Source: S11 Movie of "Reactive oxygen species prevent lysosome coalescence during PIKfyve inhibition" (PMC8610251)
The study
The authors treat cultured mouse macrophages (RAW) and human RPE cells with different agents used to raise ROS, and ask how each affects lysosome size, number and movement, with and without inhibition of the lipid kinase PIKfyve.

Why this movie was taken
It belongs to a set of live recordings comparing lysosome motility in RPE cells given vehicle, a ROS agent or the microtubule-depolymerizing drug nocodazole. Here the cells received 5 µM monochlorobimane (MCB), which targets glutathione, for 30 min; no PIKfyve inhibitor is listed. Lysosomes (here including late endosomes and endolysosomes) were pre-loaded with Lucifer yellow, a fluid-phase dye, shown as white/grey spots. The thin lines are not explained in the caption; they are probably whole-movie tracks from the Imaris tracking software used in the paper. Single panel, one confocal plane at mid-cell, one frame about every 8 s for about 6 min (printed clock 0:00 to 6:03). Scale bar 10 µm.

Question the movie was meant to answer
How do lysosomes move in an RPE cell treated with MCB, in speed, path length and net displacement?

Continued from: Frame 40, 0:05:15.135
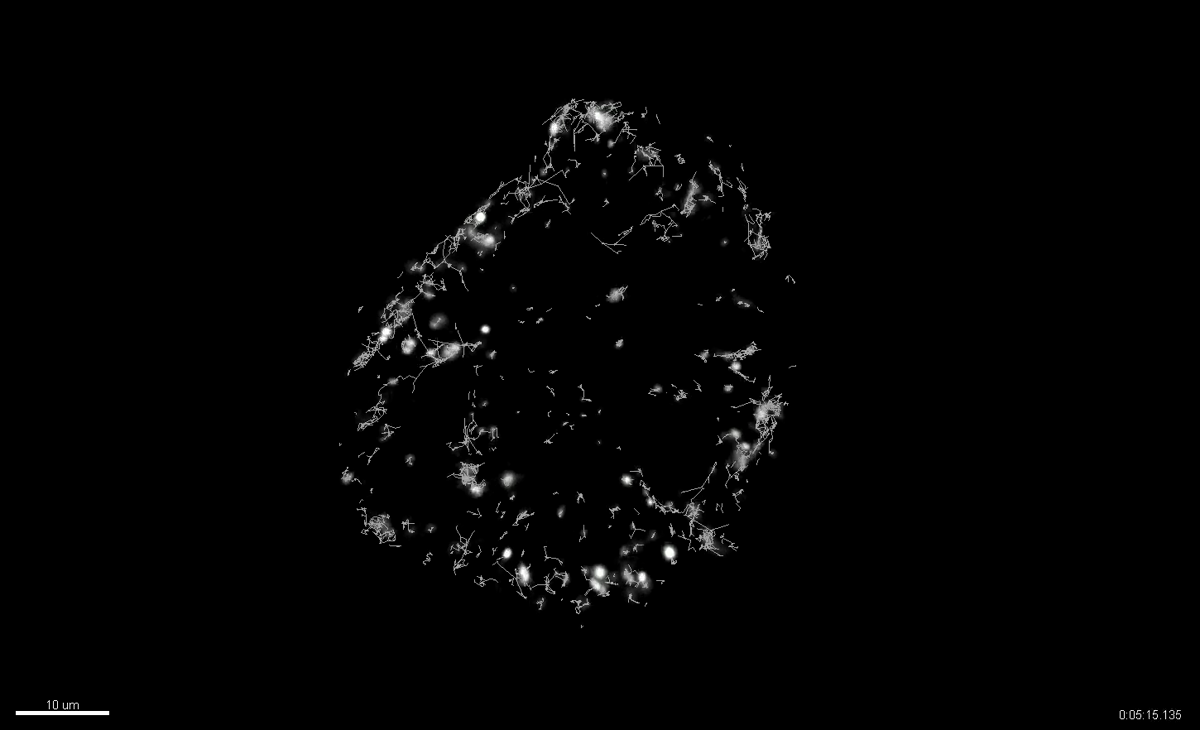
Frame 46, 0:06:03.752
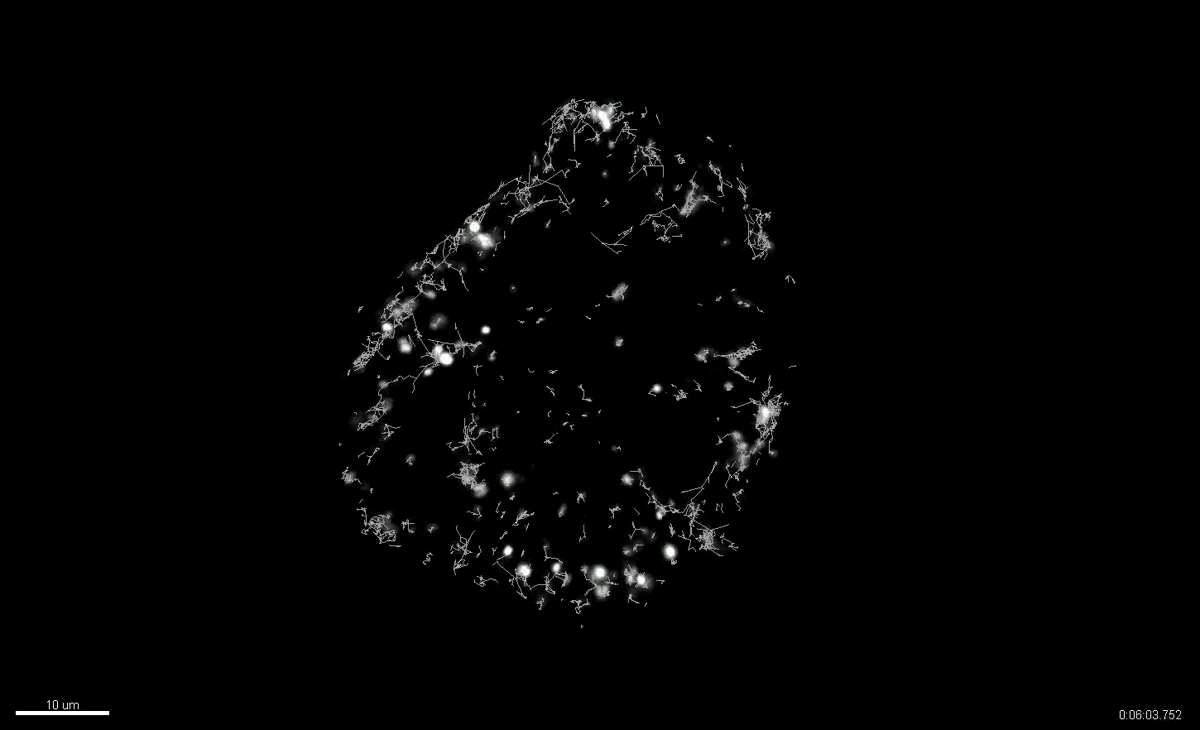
Lysosomes finish the movie much as they began it: most stay confined, and a few make short moves near the margins. The left-flank lysosome that earlier ran in and out keeps creeping outward along the long track line, by about 1 µm, and finishes within about 1 µm of where its inward run began. The outer lysosome at the upper left margin moves toward the nearest inner one late on, leaving roughly 1.8 µm between them. They remain distinct, so approach without visible fusion fits better than a merger.

On the left flank, the hazy cluster yields one compact, bright lysosome within 16 s, and in the last 8 s a small lysosome stands clear of its outer edge beside the track line used for the earlier departure. Fusion, then fission or a departing visitor, are possible, but focus or regrouping is as likely. An interior lysosome toward the right flank sharpens, while the apex one shuttles about 1 µm along the margin and disappears, probably by vertical movement. A lower-margin lysosome lengthens briefly, then rounds up without visibly dividing. Its brightest neighbours hold.

Over six minutes, directed transport, reversals and local contacts persisted under MCB, with low net displacement for most lysosomes and no obvious swelling. Whether MCB slowed them requires the vehicle tracks.

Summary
Lysosomes receive Lucifer yellow by endocytosis. In mammalian cells generally, motors move them along microtubules while tethers and opposing motors hold them back. In this MCB-treated RPE cell, most bright lysosomes stayed confined near the margins from 0:00 to 6:03, as expected of tethered or paused organelles. A few moved in a stop-and-go fashion. A central one covered about 2.7 µm in 16 s around 0:49 and parked; one on the right flank covered about 1.5 µm by 1:21. The longest run was inward: a left-flank lysosome travelled about 6 µm from 1:37 to 2:10, stayed against a bright lysosome, left again by 2:26 and ended 4.4 µm away at 2:50. It then reversed, turned outward once more and finished within about 1 µm of its starting place. A lower-margin lysosome made a 1.5 µm out-and-back trip between 3:46 and 4:35, and an apex one moved about 2 µm and partly returned (4:35–5:40). Two upper-left lysosomes touched at 3:14 and parted without visible fusion. Several others appeared or faded separately, best explained by vertical movement through focus. No swelling or general dye loss was evident. Motors, microtubules, glutathione and ROS were not measured.

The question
The movie answers this partly. Most lysosomes have low net displacement, as the persistent lower-margin lysosomes show when 0:00, 3:14 and 6:03 are compared. Directed moves are few: the quicker steps average about 0.2–0.26 µm/s and the slower runs about 0.06 µm/s. Path length can far exceed net displacement, since the left-flank lysosome covered roughly 15 µm and ended within about 1 µm of its start. Sampling every 8 s and focus loss probably underestimate speed and path length. Linking spots in the same way, the mean shift per frame was about 0.24 µm here, 0.30 µm in the vehicle RPE cell (S7) and 0.09 µm in the 10 µM nocodazole cell (S13). These are rough values from one cell each, with different spot densities. They place the MCB cell near vehicle and well above nocodazole, so transport persists, but a modest slowing can be neither shown nor excluded without many cells.

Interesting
First, one lysosome visits another and goes back (1:37–6:03). It runs in along the same line on which it later creeps out, after about 16 s beside a bright lysosome. In other cells, transient kissing fusions exchange contents [PMC5026700], but passing at different depths or a tether without fusion would look the same. Confidence is high for the round trip, low for any exchange. Differently dyed lysosome populations and fast volume imaging would test it, and dynein or kinesin knockdown would test the reversal.

Second, three held lower-margin lysosomes creep inward by about 0.9–1.3 µm over the movie. The inner left-flank one barely moves, and lysosomes followed for at least 4 min show no general inward bias (0.1 ± 0.2 µm), so local cortical flow or slow transport is likelier than whole-cell contraction. Confidence is moderate for the shift, low for the cause; membrane and actin labels and immobile reference beads would test it.

Third, mobile lysosomes travel beside held ones, clearest at the lower margin (1:21–2:50) and on the left flank (1:37–2:50). Local differences in motors, tethers or ER contacts could explain this; in other cells SNX19 tethers endolysosomes to the ER and lowers their motility [PMC8316374]. Confidence is moderate for the contrast, low for the cause. Co-imaging microtubules, ER and lysosomes, with motor or tether knockdown, would test it.

